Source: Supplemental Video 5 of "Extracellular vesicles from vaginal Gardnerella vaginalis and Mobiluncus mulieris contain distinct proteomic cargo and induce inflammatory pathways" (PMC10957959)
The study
The authors isolate extracellular vesicles (bEVs) from cultures of three vaginal bacteria, Lactobacillus crispatus, Gardnerella vaginalis and Mobiluncus mulieris, analyse their proteins, and test how human cervical, vaginal and immune cells respond to them.

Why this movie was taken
It is one of a set of live recordings pairing each vesicle type, or a culture-medium control, with each epithelial cell line. Here, ectocervical epithelial cells (Ect1/E6E7 line) were given G. vaginalis bEVs (10^9 per dish, 2 x 10^5 cells plated). Green: cells stained with a Cytopainter dye. Red: bEVs labelled with rhodamine B isothiocyanate; individual vesicles average about 150 nm across. Single panel, Zeiss 880 confocal, temperature-controlled chamber, one field. One image per minute for 30 min, covering 30 min to 1 h after the bEVs were added; 31 frames. No clock or scale bar is visible in the first and last frames.

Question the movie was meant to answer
Where is the red bEV signal relative to the green cells, and does its position or amount change during the recording?

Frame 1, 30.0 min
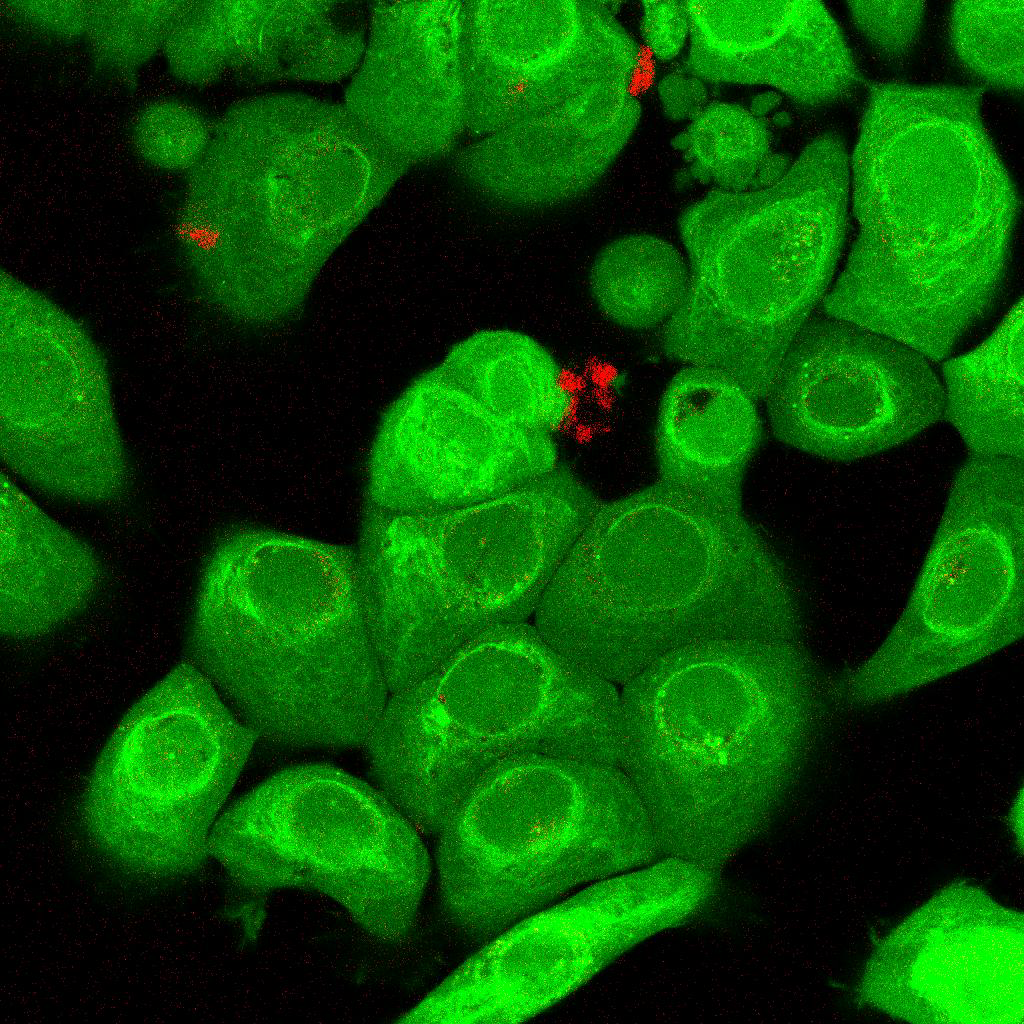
Ectocervical epithelial cells line the outer cervix and meet vaginal bacteria and the vesicles they shed. G. vaginalis bEVs are membrane-bound packets of bacterial protein and lipid that could stick to the epithelial surface, signal from there, or be taken up by endocytosis, which in epithelia generally carries cargo toward lysosomes near the nucleus. The experiment asks which of these locations the rhodamine-labelled bEVs occupy, and whether that changes.

Most cells look intact, spread and packed into islands, with Cytopainter filling the cytoplasm and concentrating in a perinuclear, probably membrane-rich zone. A few cells are rounded, and one is ringed by blebs, suggesting it is dying; a single frame cannot tie that to the vesicles.

After 30 min, the bEVs are already unevenly distributed. Large clumps, each necessarily many 150 nm vesicles, sit at the margins of a few cells, the largest against a rounded pair. Much fainter rhodamine specks cluster beside the nuclei of several cells, where endosomes would be expected, so some uptake has probably occurred. The brightest Cytopainter cells lack matching specks, which argues against simple bleed-through, but one optical plane cannot exclude vesicles lying above the cell or dye released from them.

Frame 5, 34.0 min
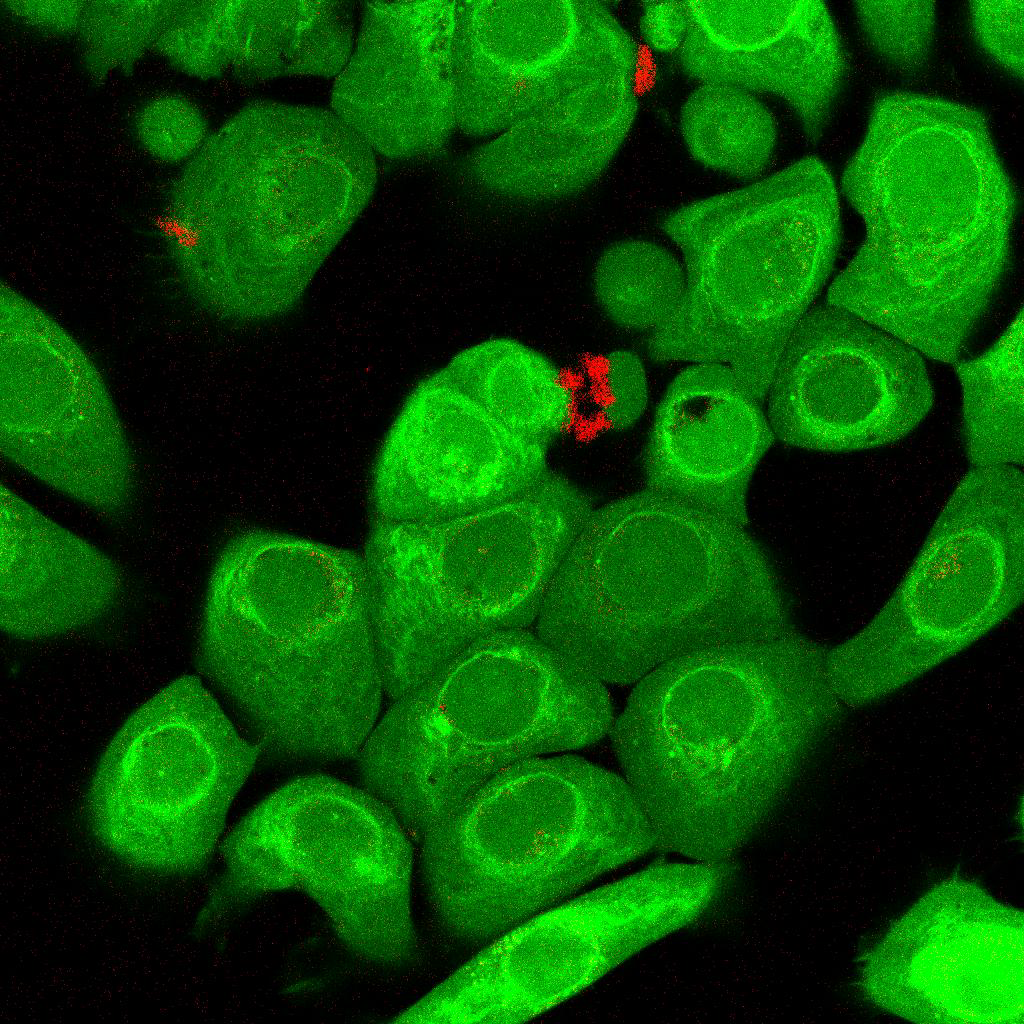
The epithelial cells are still remodelling their edges, and the bEV clumps move with them rather than visibly entering. The cell carrying a marginal clump pulls back from its neighbour and shifts away from it. Its clump travels with the advancing edge, among fine membrane projections, so it is probably attached to the surface or those projections.

At the largest clump, a smooth Cytopainter-filled body enlarges steadily on the side opposite the rounded pair. It could be a growing bleb or a rounded cell entering the optical plane; sharper margins elsewhere suggest some focal drift.

The blebbing cell turns smooth and round between 32 and 33 min. This weakens my earlier suggestion that it was dying: a contractile actin cortex can retract blebs, although a focus change could also hide them.

Faint perinuclear bEV specks stay in largely the same cells without clear accumulation, as expected if earlier uptake had already delivered them there.

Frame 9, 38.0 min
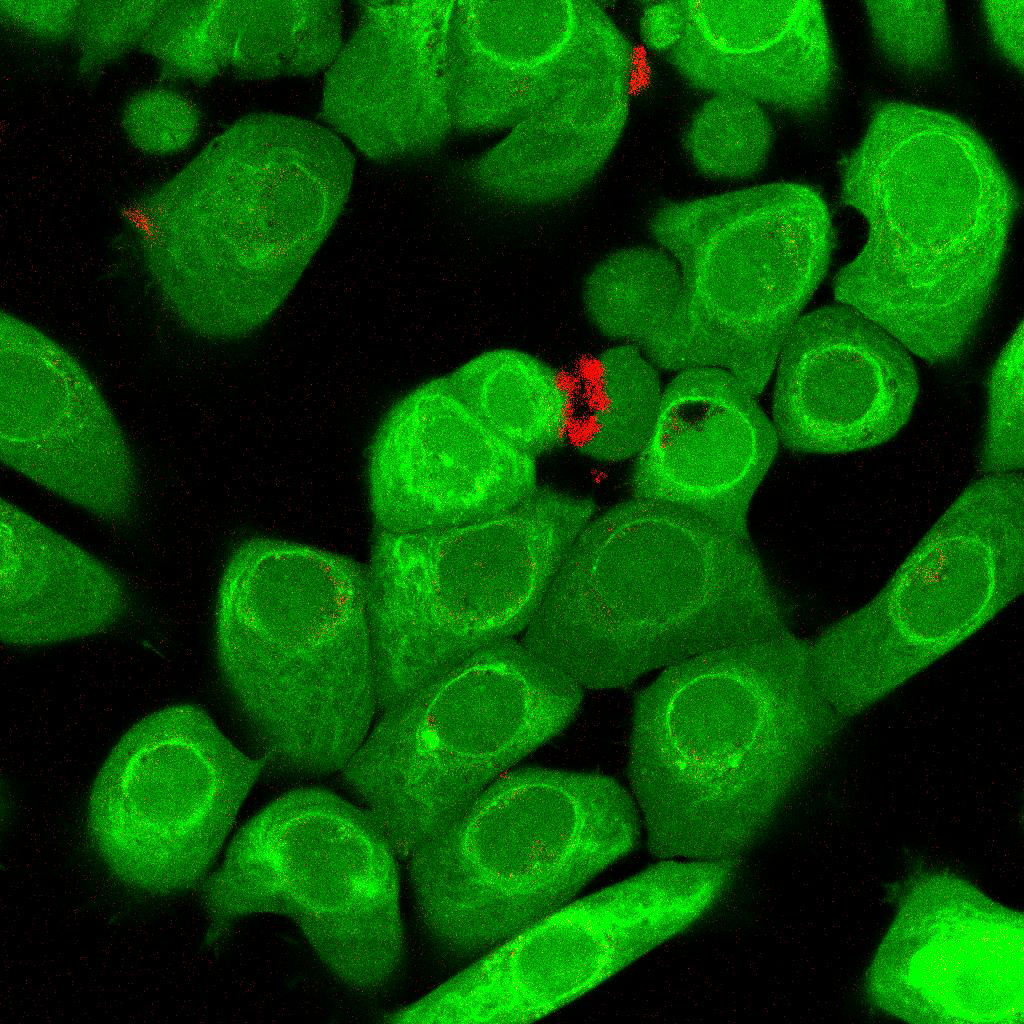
The vesicles remain split between surface clumps and faint perinuclear specks, but both begin to change while the epithelial cells reshape. The migrating cell still carries its clump at the leading margin, which supports attachment, yet the clump's signal falls by nearly half between 35 and 38 min. Dispersal, uptake or tilt out of the optical plane could each cause that, and nothing is seen moving inward.

The smooth body beside the largest clump keeps growing and now presses against it, holding the clump between itself and the rounded pair. It shows no nuclear rim, which favours a cytoplasm-filled bleb, but ordinary blebs expand within about 30 s and retract over 1–2 min (PMC4632591), so an out-of-plane rounded cell remains possible.

Just below it, a small rhodamine cluster appears by 36–37 min. In the neighbouring cell, specks beside the vacuole-like space increase from 36 min, to roughly three times their earlier signal by 38 min. Vesicle movement or uptake could explain this, as could focal drift. Other perinuclear specks persist without clear accumulation. A gap in the middle of the island grows several-fold from 34 min, probably as cells contract or loosen contacts; the movie does not show whether bEVs cause this.

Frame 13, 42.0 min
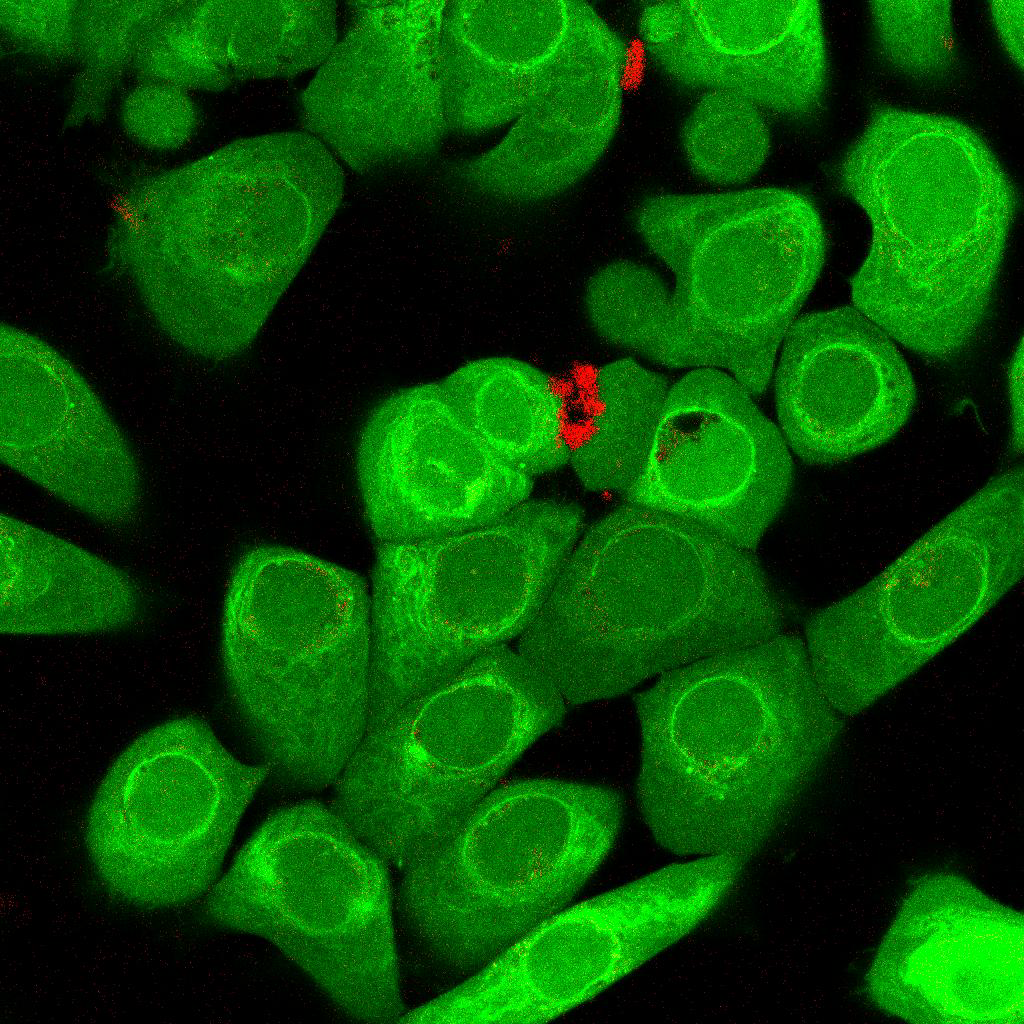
The epithelial cells keep extending and reshaping lobes while most vesicle material stays outside or at their edges. The smooth body beside the largest clump loses its roundness by 40 min and becomes angular, fitting against its neighbours. This shape, with its persistence, makes an ordinary bleb or floating rounded cell less likely than I suggested; it is probably a spreading lobe of a cell whose nucleus lies outside this plane. Nearby, another round body now shows a broad cytoplasmic connection to its nucleated cell.

The largest clump remains wedged between cells without obvious inward loss. The small cluster below ends up in the narrowing gap, at the lower neighbour's edge, perhaps carried there by cell movement. The migrating cell's clump dims and frays among its projections by 40–41 min; dispersal, uptake or a focus shift could explain this, since no matching internal rise is clear.

Specks lining the vacuole-like space persist in every frame, strengthening the case for internalised vesicles, though not for continuing uptake.

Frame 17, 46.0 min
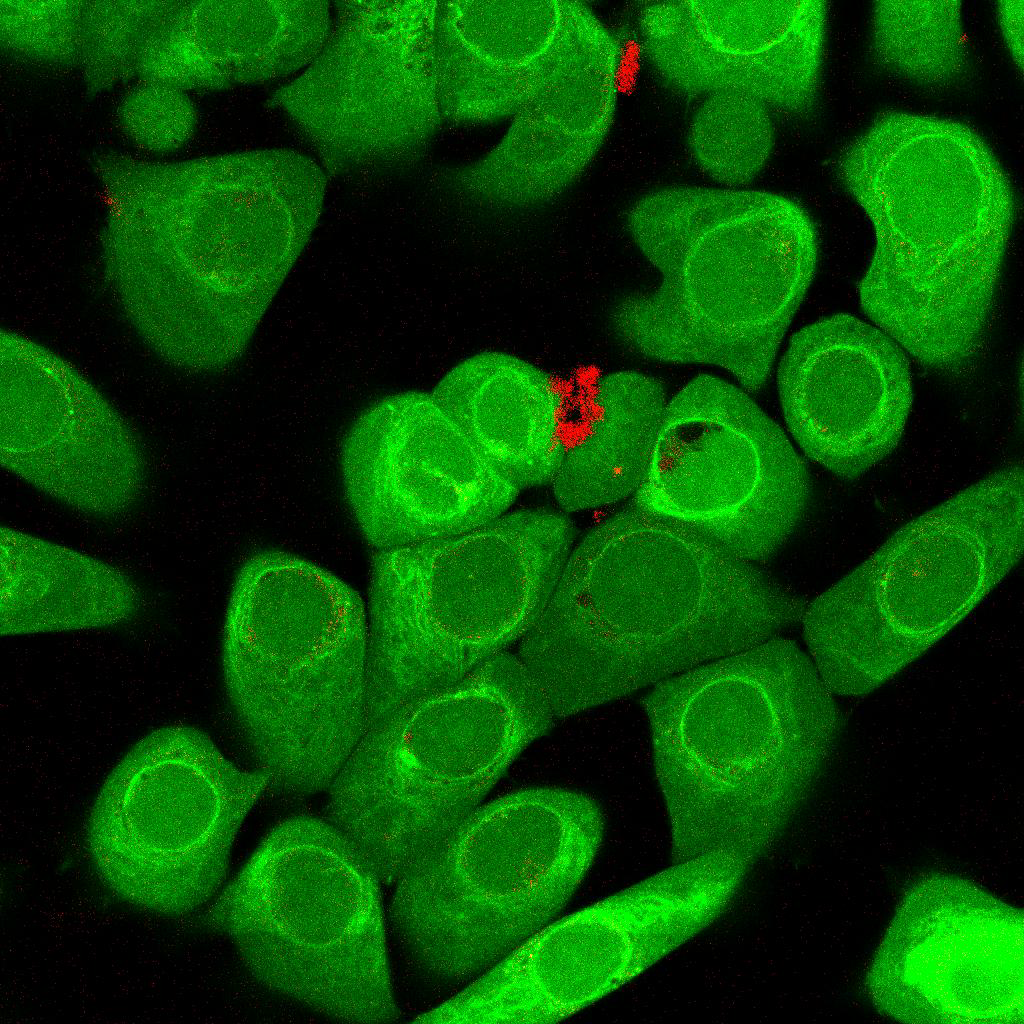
The clearest candidate for bEV material inside a cell now appears in the lobe touching the largest clump. Only faint specks are visible there at 42–43 min, but from 44 min a compact rhodamine spot persists and brightens, surrounded by cytoplasm. Vesicles may have gathered in an endosome, but an existing one could also have drifted into this optical plane. The clump itself shows no obvious loss, so any transfer from it is small. Supply is not limited to it: small rhodamine fragments appear in the open space between cells at 44 and 45 min and are gone a minute later, so loose aggregates still pass by.

In the dim cell just below, a Cytopainter-excluding space beside the nucleus becomes distinct by 45–46 min, with rhodamine specks around it. It resembles the vacuole-like space in the neighbour and is probably an enlarged endosomal or lysosomal compartment, though its contents are unknown.

The lobe meanwhile extends toward that lower cell, and the small cluster stays at their junction. Nearby, the once-round protrusion broadens into its parent cell, as expected for spreading cytoplasm. The migrating cell's edge smooths and keeps only a small clump remnant, without a clear matching rise inside.

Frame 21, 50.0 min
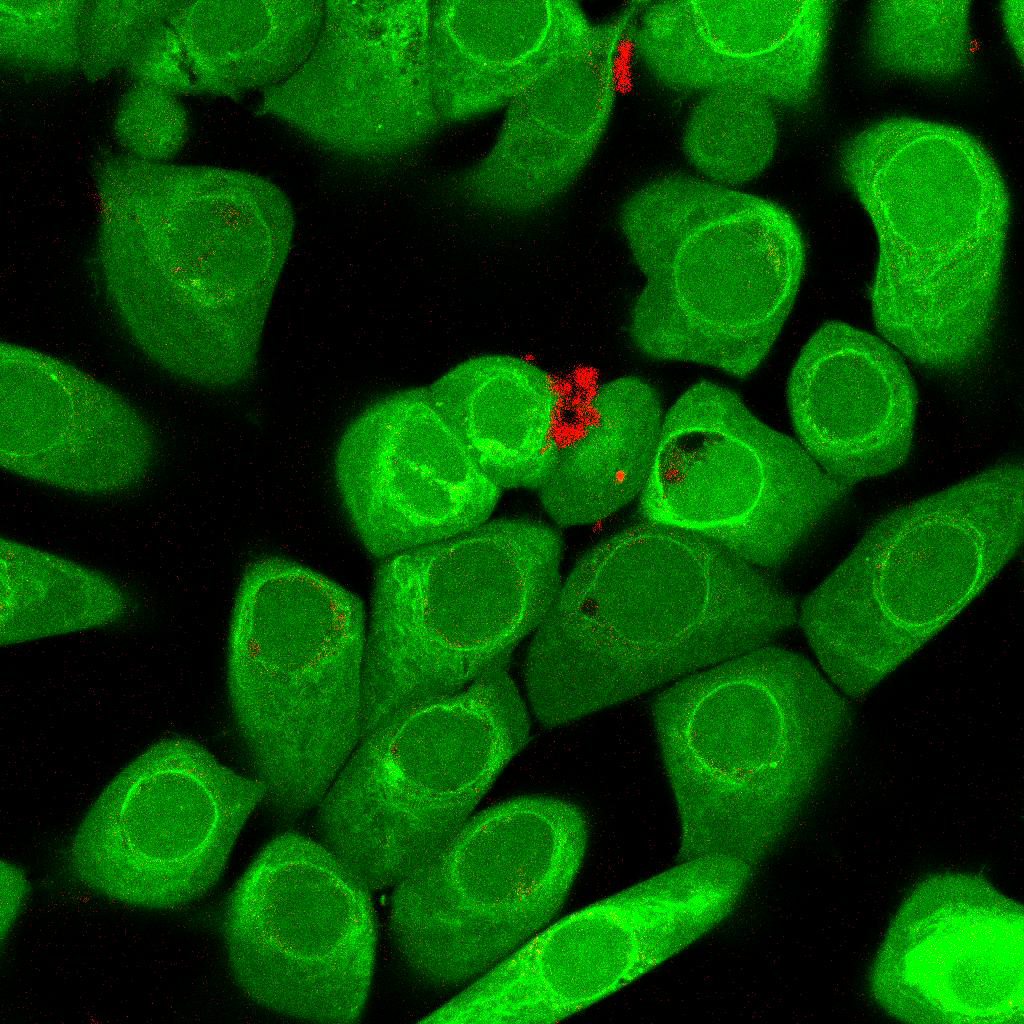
The bEV-bearing compartments hold their places while the epithelial cells reshape around them, which strengthens the case that some vesicle material is inside cells. The compact spot in the lobe persists in every frame, staying surrounded by cytoplasm as the lobe extends toward its lower neighbour. Its rhodamine signal roughly doubles between 46 and 50 min, while the adjacent large clump does not brighten. Cytopainter overlaps the spot, so it is probably an endosome or lysosome gathering more vesicles, though a small focus change could also brighten it. In a cell at the island's outer edge, specks beside the nucleus also gather into a compact spot over these minutes.

Specks beside the vacuole-like space remain, and the Cytopainter-excluding space in the lower cell becomes rounder and sharper, consistent with a membrane-bound vacuole. In the migrating cell, the marginal clump is nearly gone in this plane while specks within the nuclear outline become more distinct from 48 min. They probably lie in cytoplasm above or below the nucleus, or in a nuclear fold; the frames do not show transfer from the margin.

The largest clump shows no clear loss. The notched cell withdraws its lower tip, while the vacuole-bearing cell extends a corner outward, so edge remodelling continues.

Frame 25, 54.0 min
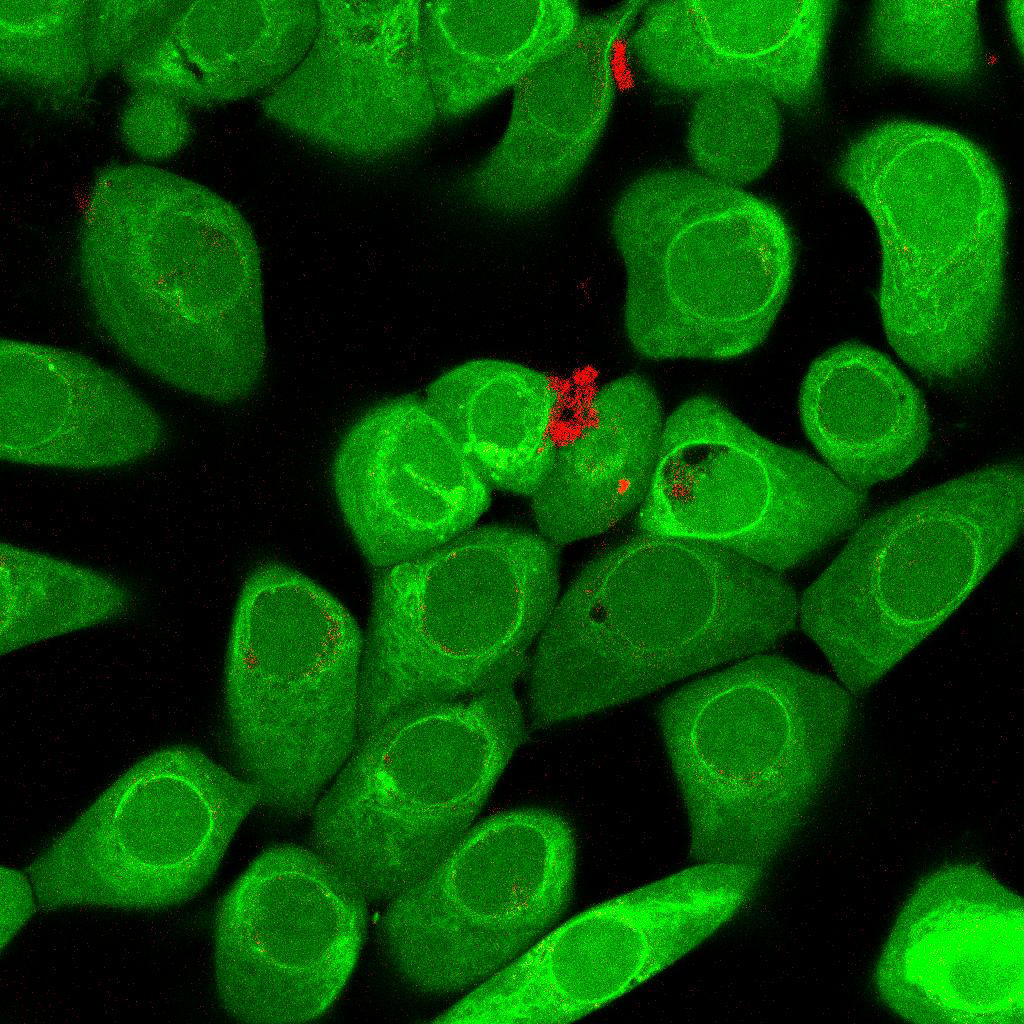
Rhodamine inside cells now rises in two neighbours beside the largest clump. In the cell with the vacuole-like space, speck signal jumps by about half at 51 min and stays there, spreading from the edge of the space over the side of the nucleus. The empty part of the space keeps its size and sharpness, so a focus change alone does not easily explain the gain, although one plane cannot exclude it. The compact spot in the cell touching the clump also gains about half its signal by 54 min. Vesicles are probably still accumulating in endosomes or lysosomes, but none is seen arriving.

The cell touching the clump is meanwhile settling into the imaging plane. A brighter, mottled Cytopainter zone develops in its centre from about 51 min. This resembles the perinuclear membranes of its neighbours, so the "lobe" is probably a whole cell seen near its upper or lower surface, and the spot lies beside this zone, where late endosomes or lysosomes usually gather. The small cluster at its lower junction becomes fainter by 53–54 min.

The migrating cell advances and draws in its rear. Rhodamine is again visible at its leading margin, but only a small fraction of the early clump signal returns, so focus explains part of the change at most. The notched cell smooths its indentation, and a peripheral cell extends a process that reaches its neighbour by 54 min. Such motility suggests these cells remain healthy.

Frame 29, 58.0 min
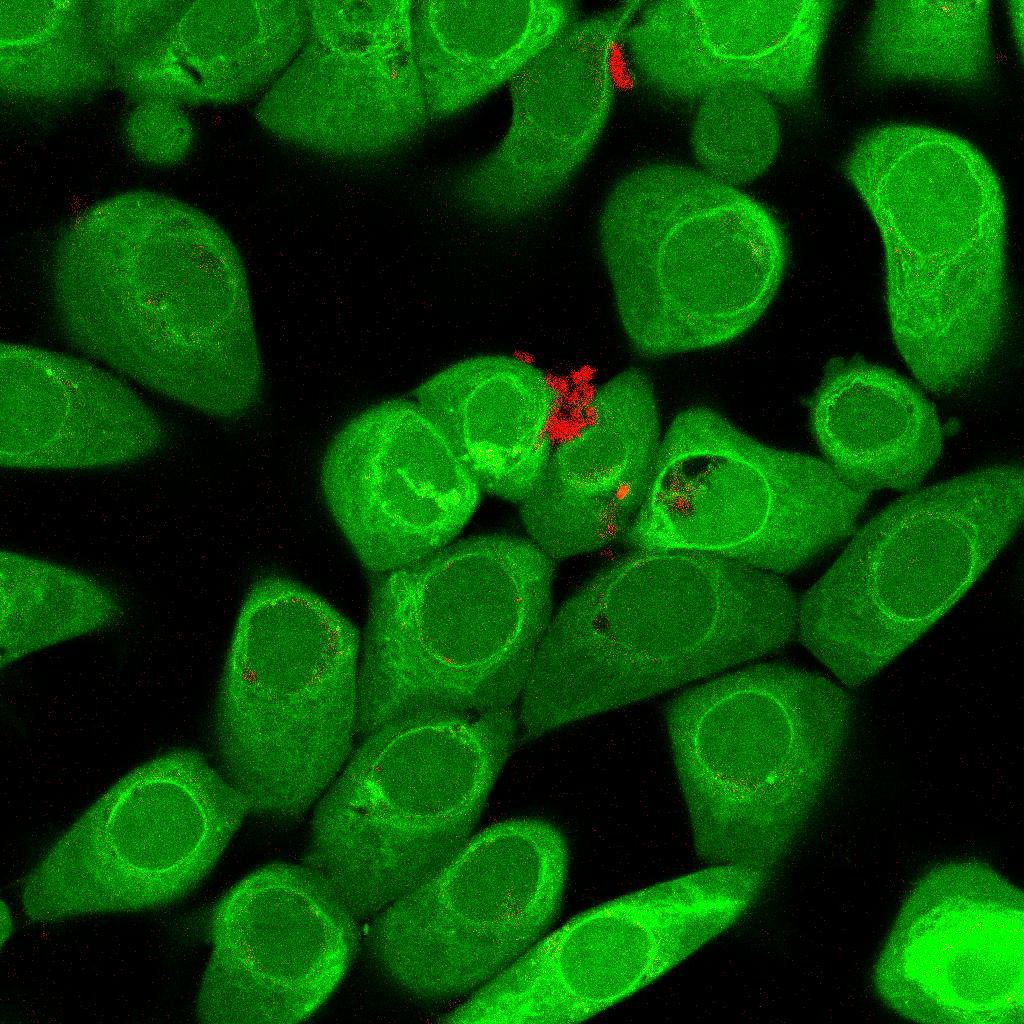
The cell touching the largest clump is now clearly a whole cell, as a curved nuclear rim sharpens from 55 to 58 min. Rhodamine specks line the lower side of this rim, and the compact spot, now steady, lies just outside it, a position that fits late endosomes or lysosomes. Because rim and specks emerge together, the nuclear region probably moved into the imaging plane, revealing earlier uptake rather than new delivery.

The neighbouring cell is harder to explain that way: the specks beside its vacuole-like space gain more than a third in signal between 54 and 58 min while the space itself stays unchanged, so vesicles may still be gathering there.

Between the spot and the lower junction, a trail of specks builds from 55 min. It reaches the place where the faded cluster lay, so that cluster may have been partly out of plane. The trail could be vesicles in endosomes or vesicles stuck to the cell surface; no speck can be followed moving inward.

A small rounded cell nearby, smooth at 54 min, carries clear surface blebs from 56 min. Local actin-cortex weakening under contractile pressure would produce these, but its few rhodamine specks do not implicate bEVs. The largest clump persists, with a small satellite now visible on the adjacent rounded cell.

